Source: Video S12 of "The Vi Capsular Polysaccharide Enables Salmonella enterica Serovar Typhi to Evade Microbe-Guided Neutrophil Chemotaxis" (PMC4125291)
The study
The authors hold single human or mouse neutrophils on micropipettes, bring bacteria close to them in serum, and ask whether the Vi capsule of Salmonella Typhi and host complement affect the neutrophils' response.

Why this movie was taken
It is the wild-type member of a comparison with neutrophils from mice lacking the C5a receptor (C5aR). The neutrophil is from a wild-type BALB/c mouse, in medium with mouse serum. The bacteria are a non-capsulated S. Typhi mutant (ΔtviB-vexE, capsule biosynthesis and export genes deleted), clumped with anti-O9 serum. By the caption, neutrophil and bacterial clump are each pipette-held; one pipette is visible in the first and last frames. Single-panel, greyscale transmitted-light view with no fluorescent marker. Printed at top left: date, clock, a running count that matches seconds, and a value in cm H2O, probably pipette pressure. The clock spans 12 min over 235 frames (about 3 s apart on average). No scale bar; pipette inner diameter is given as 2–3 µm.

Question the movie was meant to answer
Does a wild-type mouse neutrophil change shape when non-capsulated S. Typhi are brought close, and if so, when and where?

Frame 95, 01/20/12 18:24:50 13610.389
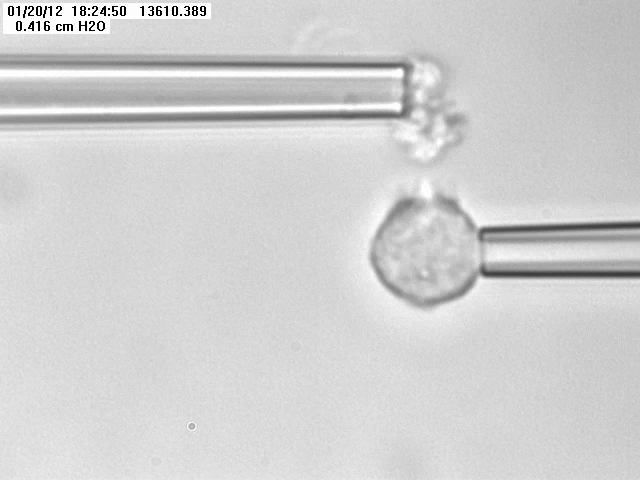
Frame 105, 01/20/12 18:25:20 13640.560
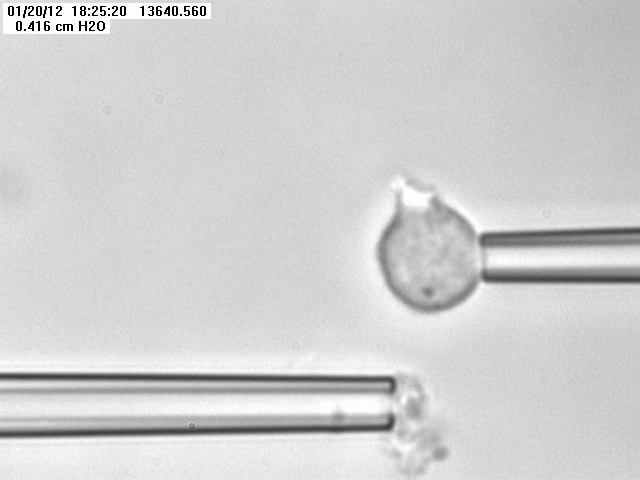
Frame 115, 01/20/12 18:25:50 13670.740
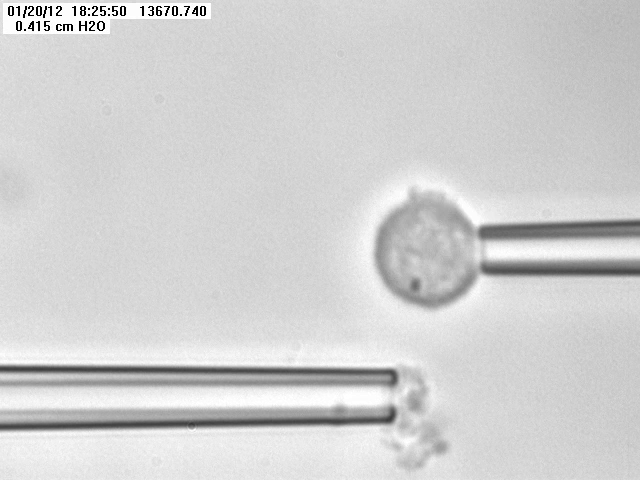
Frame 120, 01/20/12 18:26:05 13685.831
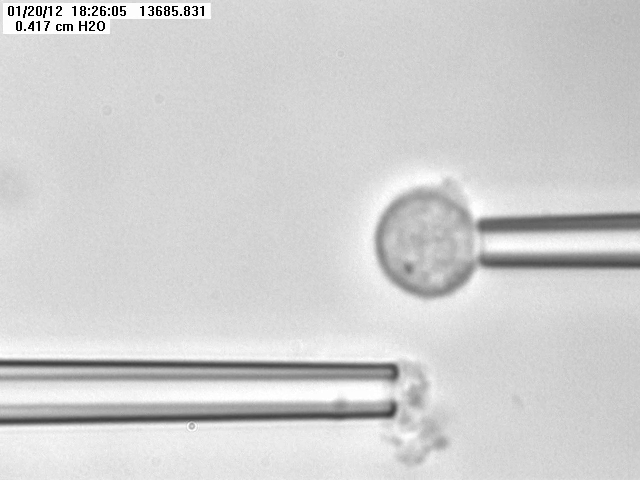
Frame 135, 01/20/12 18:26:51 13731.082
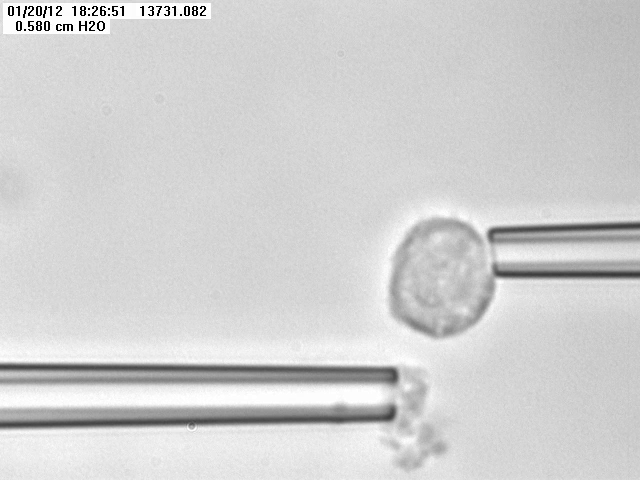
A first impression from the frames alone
The neutrophil's front keeps growing after its source has moved to the opposite side, then collapses late. Seen: the clump leaves by about frame 98 and is opposite by frame 100. The old front still goes from a narrow peak to a ruffled, broad-based pseudopod that draws the body into a shoulder (frames 101-107), then falls to low ruffles by frames 110-115. The first front also fanned out after its source left (frames 67-74). The third kept nearly its full length for about 20 s after the move at frames 158-160. Known: a small diffusing protein crosses such gaps within about a second, and a modelled C5a cloud disperses within seconds of source removal (source cited in the notes). Inference: the front runs for tens of seconds on internal positive feedback or stored signalling. This gives a single-cell measure of polarity memory, with growth and not only persistence after stimulus loss. Alternatives are attractant still bound near the membrane, or shed fragments left at the old site.

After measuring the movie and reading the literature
One neutrophil arm grew after bacteria moved away
In one mouse neutrophil, one of three protrusions made toward a clump of bacteria clearly kept enlarging for about half a minute after the clump had been moved to the cell's other side, and then collapsed.

The cause of this behaviour is untested: the bacteria were relocated, not removed, and nothing in the film reports attractant, receptors, Rac or actin. What can be tested is whether a front really grew on the wrong side.

Neutrophils follow microbes by extending an actin-filled pseudopod toward C5a. The source paper says that, in human cells, pseudopods responded quickly to relocation. In this mouse cell, the second front was a narrow peak when the clump was carried from above to below, between frames 97 and 100. It then lengthened, fanned out and drew the body into a shoulder. Area rose from 179 to 998 square pixels in about 30 s; length peaked after about 18 s; by 48 s only low ruffles remained. Three thresholds give a 3.6- to 6.6-fold gain at constant body radius, and blurring reduces rather than raises area. Focus did drift, and part of the late gain is body deformation. The sector facing the new source stayed low until a small rise at frames 108-112, during the collapse.

The count is modest. Secure growth is one front of three in one cell. The first front lasted about 50 s and the third 20-25 s after their sources left, but neither can be shown to grow. In S10, old fronts outlasted both relocations and shrank. In S1, one front receded, beginning before the move, and one lamella enlarged by eye. Three other movies were only sampled.

The reader's inference of internal feedback is reasonable but unproven. Free attractant should dissipate quickly and nothing is visible at the old site. Yet the clump lay about 5 µm from the opposite side, near the usual initiation distance, and average response lag is about a minute. An established front may have been maintained by continuing C5a, or by ligand still bound. An ordinary self-timed pseudopod is listed at only about 5 s, which fits 30 s poorly. 'Growth after stimulus loss' should therefore read 'growth after stimulus reversal, once'.

The paper does not time this event; Fig. 3D appears to step over it. The nearest paper opened, PMC5445147, uses the same assay and reports retraction starting within seconds of out-of-range removal. What remains new is one measured counter-example in a different geometry. Poorly responsive cell backs and self-timed pseudopods are already known, and two classic directional-memory papers were not opened. I rate this a real but single instance of a known kind.

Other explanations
1) Ongoing C5a from the relocated clump sustaining whichever front is already established: about 0.2. For: gap near the typical 5 µm initiation distance, mean lag about 60 s; in S10 a new upper protrusion rose while the clump was taken below, so protrusions in this assay do not always face the source. Against: does not itself explain why growth was at the old side. No test here separates it from the best explanation.
2) C5a held at the membrane or receptors, or slow receptor deactivation, at the old site: about 0.15. Untested; fast modelled dispersal of free attractant does not exclude it.
3) Shed bacteria or fragments at the old site: about 0.05. Nothing visible in frames 98-107; sub-resolution material not excluded.
4) Defocus, or a three-dimensional pseudopod turning into the plane: about 0.06 for most of the effect. For: focus drift and a changing intracellular spot. Against: stable body radius, blur test, sideways fanning, body shoulder.
5) Drag or wake of the moving pipette: about 0.04. Against: gradual growth while the pipette is stationary after frame 101.

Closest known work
Nearest opened: PMC5445147 (passages). Same: pipette-held human neutrophils, C5a cloud around microbes, target repositioned to different sides. It reports retraction starting in a matter of seconds after removal beyond recognition range and models fast dissipation. Different, and what is left as new: one mouse-cell front measured enlarging about 30 s after its source was moved to the opposite side while still close.
PMC7725310 (passages): internally controlled pseudopod start and stop; neutrophil value about 5 s (column heading not seen). Differs: crawling cells, no cue reversal, shorter.
PMC10553818 (passages): optogenetic PI3K in HL-60; backs respond poorly and reorient slowly. Its reference list includes Albrecht & Petty 1998 and Prentice-Mott 2016 (PMC4747767) on directional memory; neither opened, so prior reports there are not excluded.
Abstract openings only: PMC8595366 (rear refractory to receptor input), PMC3096608 and PMC7877599 (self-generated pseudopod cycle; about 20 s local memory in Dictyostelium).

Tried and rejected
Duplicate frames: none. Defocus as sole cause: blur lowers measured area. Growth of fronts 1 and 3: not quantifiable because of refocus and merging with the clump. Growth in S10: none at either relocation; the old front withdrew, and before the first relocation the old projection was already shrinking and splitting. S1 first relocation: old front receded, starting before the bacteria moved, while a lower-left front rose. S1 timing in seconds: no printed clock, not given. General claim of polarity memory in neutrophils: dropped, as the count does not support it. No quantification was made in other movies.

